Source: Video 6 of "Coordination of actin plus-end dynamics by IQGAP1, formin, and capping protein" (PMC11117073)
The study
The authors mix purified proteins on coated glass and use TIRF microscopy to film single actin filaments assembling, asking how proteins that act at the filament plus end affect one another. No cells are present.

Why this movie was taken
It uses mDia1(FH1-C), a constitutively active formin fragment lacking the IQGAP1-binding site. All reactions contain 1 µM actin (10% Alexa 647 label, gray), 5 µM profilin-1 (PFN1) and 1 nM 549-SNAP-mDia1(FH1-C) (pink). Columns: left, no IQGAP1; middle, 1 nM 488-SNAP-IQGAP1 (green); right, 1 nM 488-SNAP-IQGAP1(BAD) (green), carrying two cysteine-to-alanine changes (C756A, C781A). Rows: merge, actin, FH1-C, IQGAP1 (no IQGAP1 row at left). SNAP labeling is incomplete, so some molecules are invisible. Author-added arrows mark single molecules of formin (pink) or IQGAP1 (green), or both together (white). Imaging interval 5 s; each column has its own clock: 120 to 140 s, 30 to 50 s and 95 to 115 s, left to right. Scale bar 2 µm.

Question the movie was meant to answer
How does this formin fragment behave at filament ends without IQGAP1, with it, or with its mutated form?

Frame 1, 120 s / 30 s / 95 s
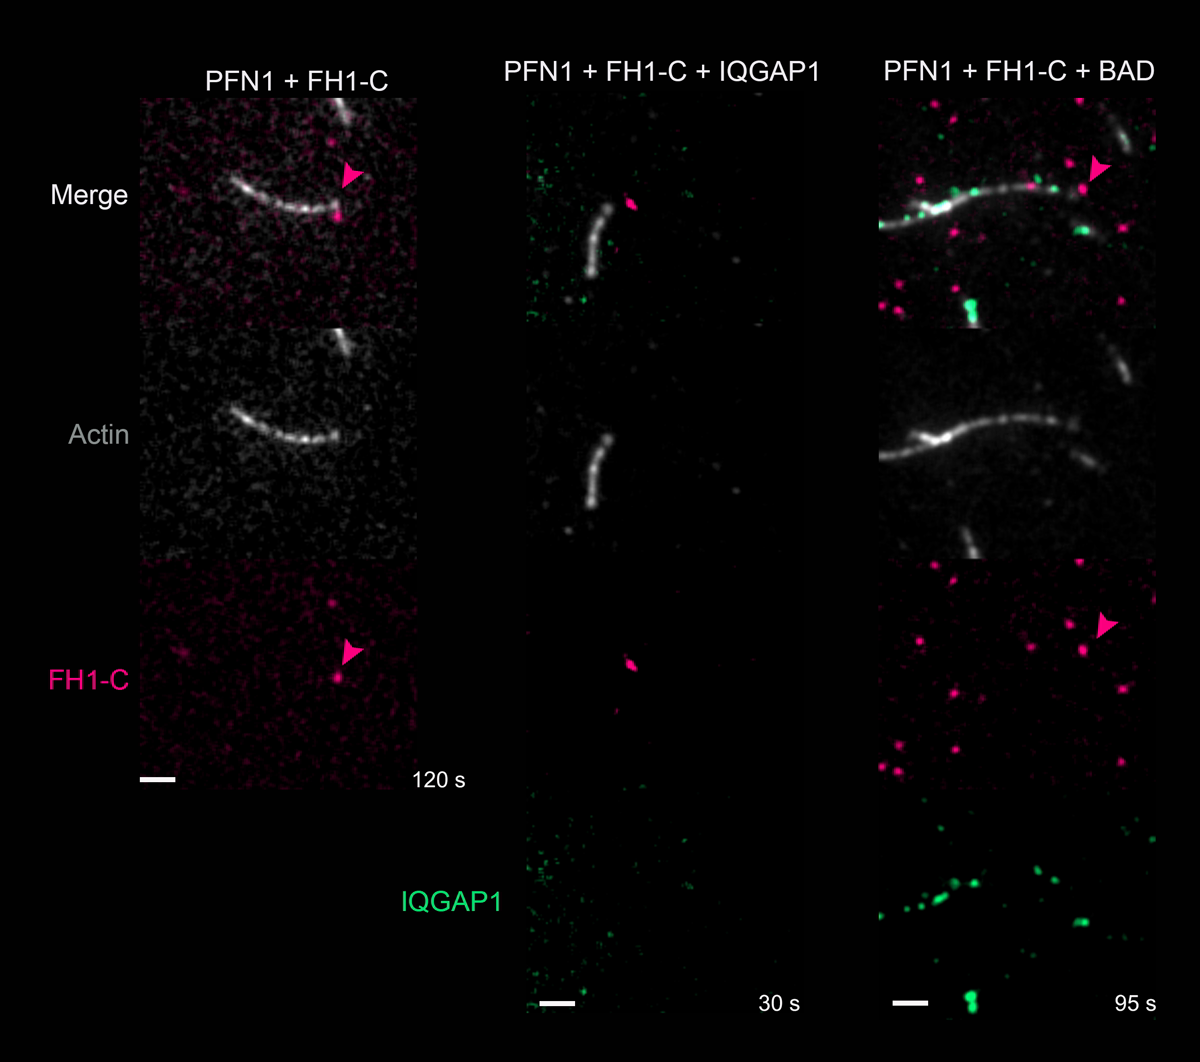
The system is a reduced actin machine. Filaments grow mainly at their plus ends, where a formin FH2 dimer can ride processively, stepping onto each new subunit while its flexible FH1 arms deliver profilin-bound actin. In other work, mDia1 with profilin elongates ends several-fold faster than free ends. PFN1 also suppresses spontaneous nucleation and minus-end growth, so elongation should report plus-end activity. IQGAP1 binds filament sides and can cap plus ends, potentially competing with formin. Because FH1-C lacks the IQGAP1-binding site, any effect here should not need that direct contact; the mutant asks whether C756 and C781 matter.

At the start, without IQGAP1, one FH1-C molecule sits at the end of a filament about 6 µm long, probably its plus end. With IQGAP1, FH1-C lies roughly 1 µm beyond a shorter filament's tip, so it is not clearly engaged, and no IQGAP1 is obvious at that tip. With BAD, an FH1-C molecule lies at or just beyond a long filament's faint tip, while BAD puncta decorate the filament's sides and an overlap with a second filament, suggesting side binding survives the mutation. Many other FH1-C molecules there lie off filaments, probably stuck to glass. Growth and processivity cannot yet be judged, and unlabeled molecules may occupy apparently bare ends.

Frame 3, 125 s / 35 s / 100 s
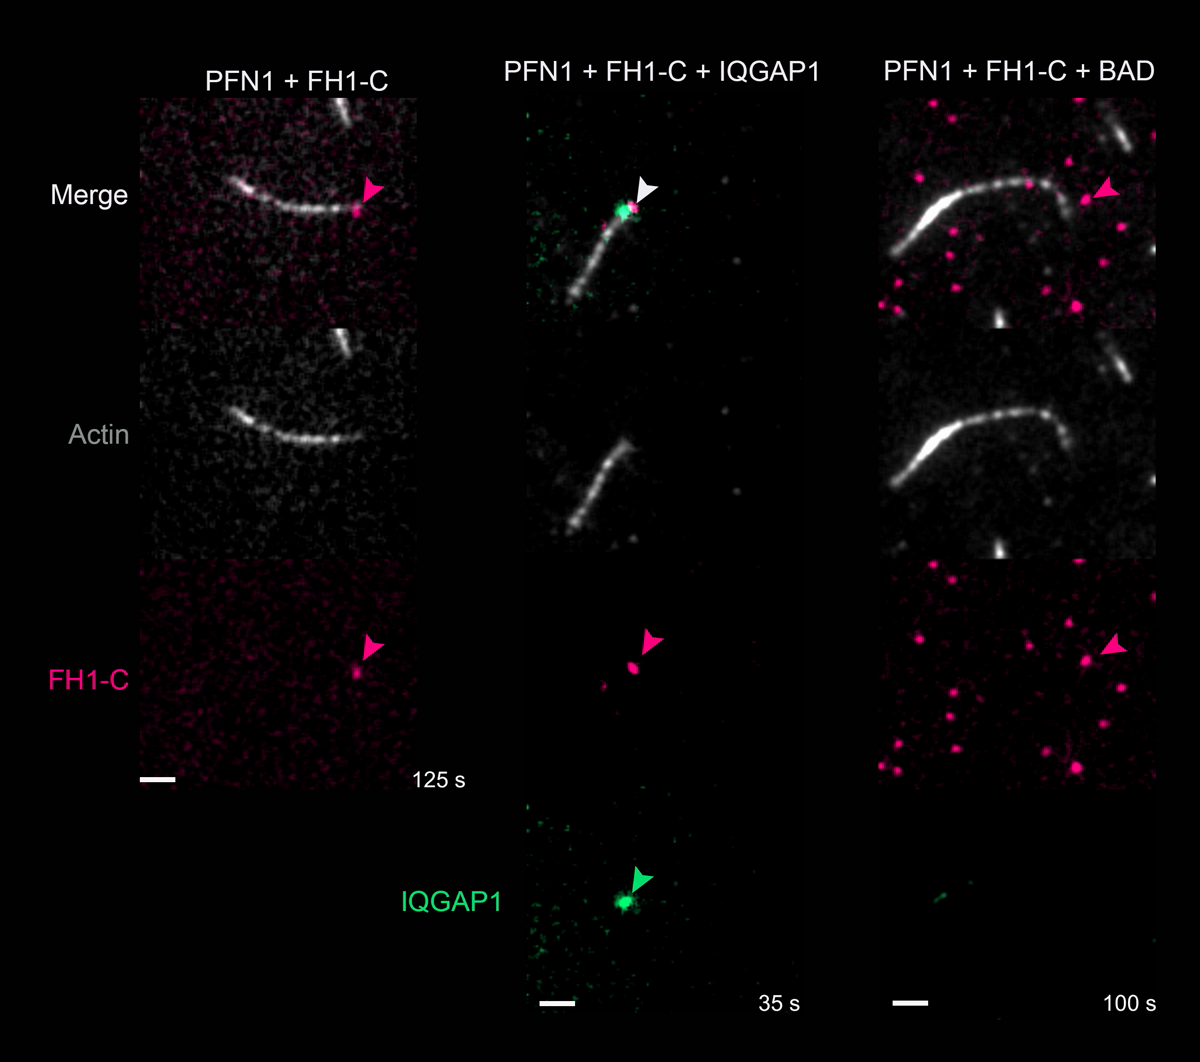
Without IQGAP1, FH1-C is driving processive growth. It advances about 1.1 µm in 5 s and stays at the tip while the opposite end holds its place, which identifies the plus end. That is roughly 80-85 subunits/s, though bending makes a single interval imprecise. The fresh segment is dim. With only 10% of actin labelled, a chance run of unlabelled subunits could explain this, as could a segment slightly off the glass.

With IQGAP1, a bright IQGAP1 signal arrives at the tip beside FH1-C, consistent with both proteins occupying one plus end, though the light cannot resolve direct contact. The visible filament lengthens by about 1.5 µm. FH1-C barely moved while the filament's far end shifted away, as expected if a surface-held formin inserts subunits. The earlier gap may have been a dim or out-of-plane segment, so FH1-C could already have been engaged and part of that gain may not be new growth.

With BAD, two overlapping filaments have aligned into a thicker stretch, probably a bundle. FH1-C lies about 1 µm from the visible tip, but it has shifted about 0.6 µm while its neighbours stayed fixed, so it is not simply stuck to glass. BAD now shows mainly as a weak signal on the bundle. The two brightest BAD signals beforehand sat on separate filaments, one of which has since moved largely out of view and the other disappeared, so those losses need not be unbinding. The dimming along this filament could be display or imaging, and cannot be read as unbinding either.

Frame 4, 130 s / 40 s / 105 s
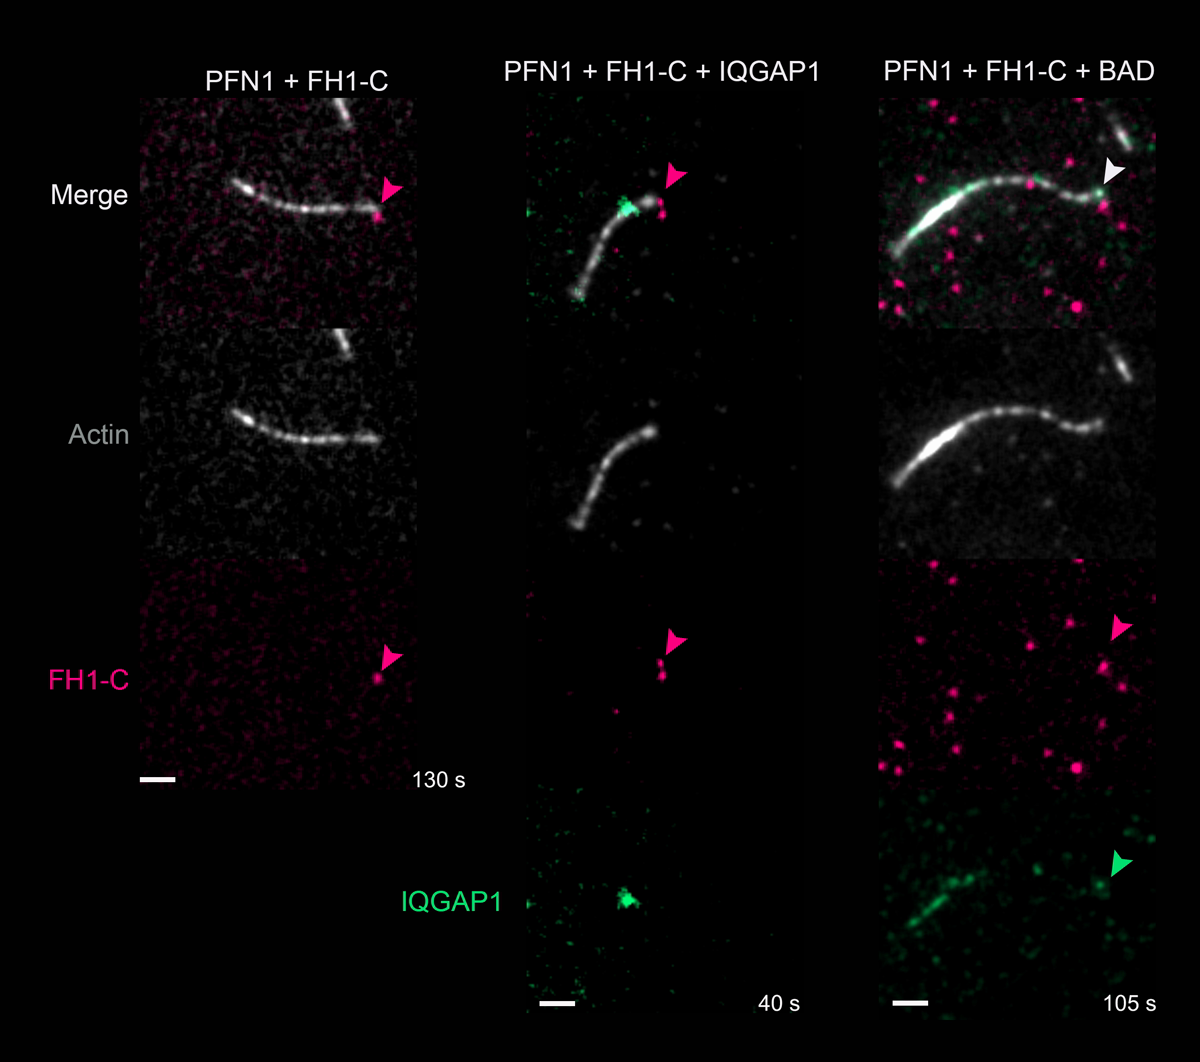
In all three reactions FH1-C now appears to track a growing plus end. Without IQGAP1 it advances another ~1.2 µm, so two intervals agree at roughly 85-90 subunits/s and support processive, profilin-fed elongation. The filament's speckles hold their places, so all the new actin is added at the formin-bound end. The newest segment is bright again beyond the dim stretch, which makes that stretch look like chance labelling.

With IQGAP1, the filament lengthens by about 1.5-2 µm and FH1-C travels with its tip, while IQGAP1 stays put and is left behind along the filament, now about 2 µm from FH1-C. Whatever the two shared at the last time point, FH1-C kept the end and growth was not stopped. IQGAP1 may have moved from end to side, or been side-bound or glass-anchored all along, so the earlier inference of joint end occupancy is weakened; a firmly surface-held formin is also unlikely. A second FH1-C spot near the tip is unexplained.

With BAD, FH1-C shifts ~1 µm as the tip swings and extends, while its neighbours stay fixed, favouring attachment. A BAD spot now lies on that tip, about 0.8 µm from FH1-C, too far apart to show contact, although tip motion between channel exposures could separate them. BAD signal also returns along the bundle, supporting side binding and a display or imaging cause for the earlier dimming.

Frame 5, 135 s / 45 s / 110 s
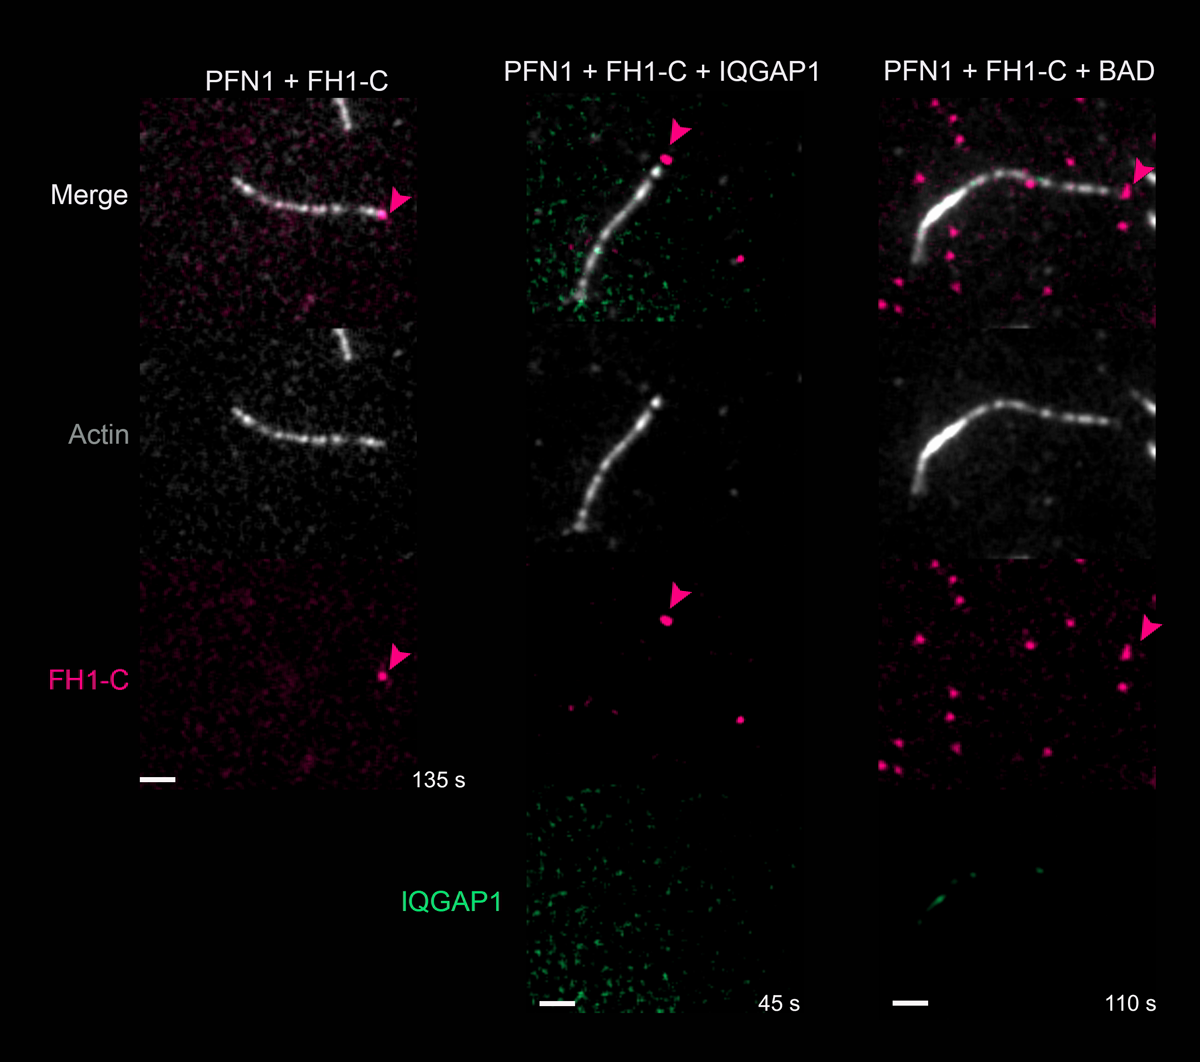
FH1-C keeps hold of the plus end in all three reactions, and elongation continues. Without IQGAP1, the tip and its formin advance only ~0.3 µm, well below the earlier ~1 µm per interval. FH1-C stays attached, so this may be a brief pause or out-of-plane bending, and the earlier rate should not be taken as constant.

With IQGAP1, the filament lengthens by roughly 1.5 µm as it straightens. One FH1-C spot leads just beyond the visible tip, so the previous second spot was either transient or motion during exposure. The bright IQGAP1 patch is gone from the filament. It probably dissociated, although bleaching is possible, which argues against lasting anchorage and shows that FH1-C outlasted the encounter.

With BAD, FH1-C moves ~1.5 µm with the straightening tip while nearby glass-bound molecules stay put, strengthening the case for attachment. BAD is no longer visible at the tip. Its signal along the bundle also dims, but a spot on the filament's side that matched the tip spot 5 s earlier is still seen, so overall dimming alone does not explain the loss. BAD probably left the tip or bleached, while FH1-C stayed.

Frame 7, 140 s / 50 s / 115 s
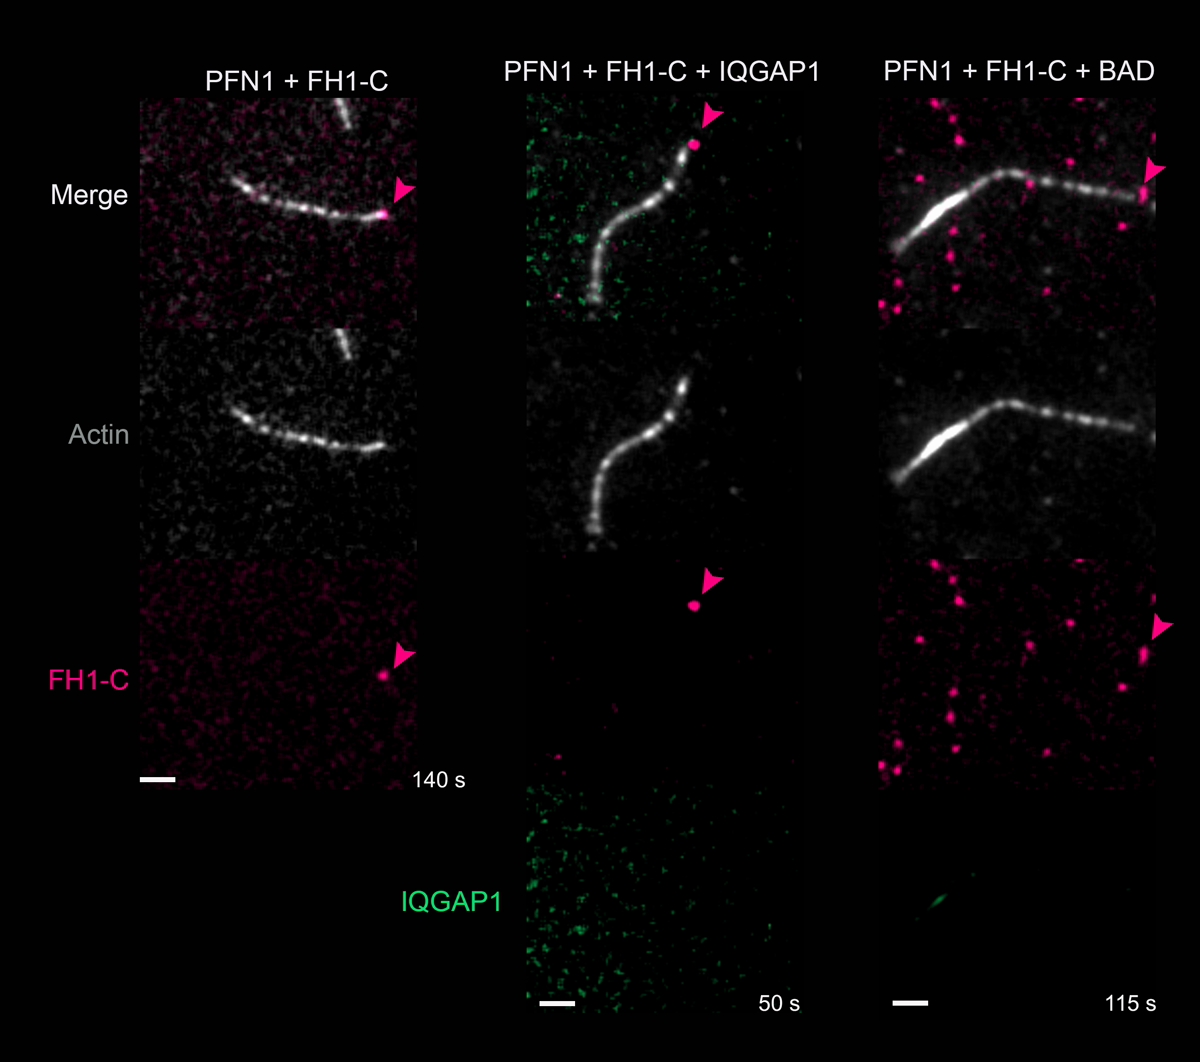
FH1-C still holds the plus end in all three reactions, but the ends are growing at different rates. Without IQGAP1, formin stays put and the filament bows slightly, adding about 0.1 µm or less along its length. A second slow interval makes a real slowdown more likely, perhaps because the formin or tip snagged on the glass.

With IQGAP1, the filament gains ~1.8-1.9 µm, roughly 135-140 subunits/s, and FH1-C advances with its tip. No IQGAP1 stands out there, though an unlabeled molecule could be. With BAD, FH1-C and tip advance ~1 µm past fixed, glass-bound formins, confirming attachment. BAD remains on the bundle, and a very faint BAD speck lies on the filament just behind the tip. It may be a new arrival or a returning molecule, and it does not move or stop FH1-C.

Neither IQGAP1 nor BAD visibly displaced FH1-C or blocked its growth here. That fits a need for the missing binding site, but one filament per condition cannot establish dwell times or rank rates. In the study's companion movie, mDia1(ΔDAD) vanishes from a plus end within 5 s of being seen there with IQGAP1. One such case is suggestive, and bleaching could mimic it.

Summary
FH1-C drives filament growth by staying at the plus end as subunits add, while its FH1 arms probably deliver PFN1-actin. Without IQGAP1 (120-140 s), it advances 1.1-1.2 µm per 5 s until 130 s, or roughly 85-90 subunits/s. The older filament's speckles hold still meanwhile. It then nearly stops but stays attached.

With IQGAP1 (30-50 s), the visible filament grows from about 4.4 to 11 µm, averaging roughly 115-125 subunits/s. An IQGAP1 signal meets the tip beside FH1-C at 35 s. By 40 s, FH1-C and the tip have moved on, leaving IQGAP1 along the filament's side, and by 45 s that signal has gone.

With BAD (95-115 s), attachment is ambiguous at first. From 105 to 115 s, FH1-C moves with the extending tip past fixed, probably glass-bound formins. BAD is clear at the tip only at 105 s, with a very faint speck just behind it at 115 s. Two filaments have aligned into an apparent bundle by 100 s. BAD signal already marks their overlap at 95 s and stays on the bundle.

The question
Partly answered. FH1-C stays on a growing plus end in all three reactions, and neither IQGAP1 nor BAD visibly displaces it or stops growth. The strongest evidence is the IQGAP1 encounter at 35 s followed by continued tracking at 40-50 s. The BAD case is weaker: at 105 s the two signals are about 0.8 µm apart, and tracking follows at 110-115 s.

This fits the idea that displacement needs the missing binding site. Formin containing that site is not shown here. In the companion movie, one mDia1(ΔDAD) disappears from a plus end within 5 s of being seen with IQGAP1, though bleaching could mimic that. FH1-C never dissociates here, so residence times are only minimums. With one filament per condition and incomplete labelling, rates and mutant effects cannot be compared.

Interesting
1. Without IQGAP1, growth falls sharply after 130 s while FH1-C stays bound, with no hidden length added by bowing at 140 s. The formin may pause in a closed state or snag on glass. The slowdown is fairly clear; its cause is not. Faster imaging of many filaments, with changed surface passivation and PFN1 dose, could separate these.

2. The two filaments with BAD stay aligned in a bright stretch from 100 s, where BAD signal persists. The mutant may still cross-link filaments. I am moderately confident of bundling, less so of its cause, since chance alignment is possible. Two-colour filaments with and without BAD, plus wild-type IQGAP1, would test this.

3. With BAD, one FH1-C molecule stays fixed beside the filament throughout, as both filament ends swing. The filament lies over it at 95 s but runs about 0.3-0.4 µm to one side from 100 s on, so firm pinning is unlikely. It may bind weakly, or merely lie near it on the glass. Confidence in any interaction is low. Measuring filament fluctuations there, and varying surface-bound FH1-C density, would help.

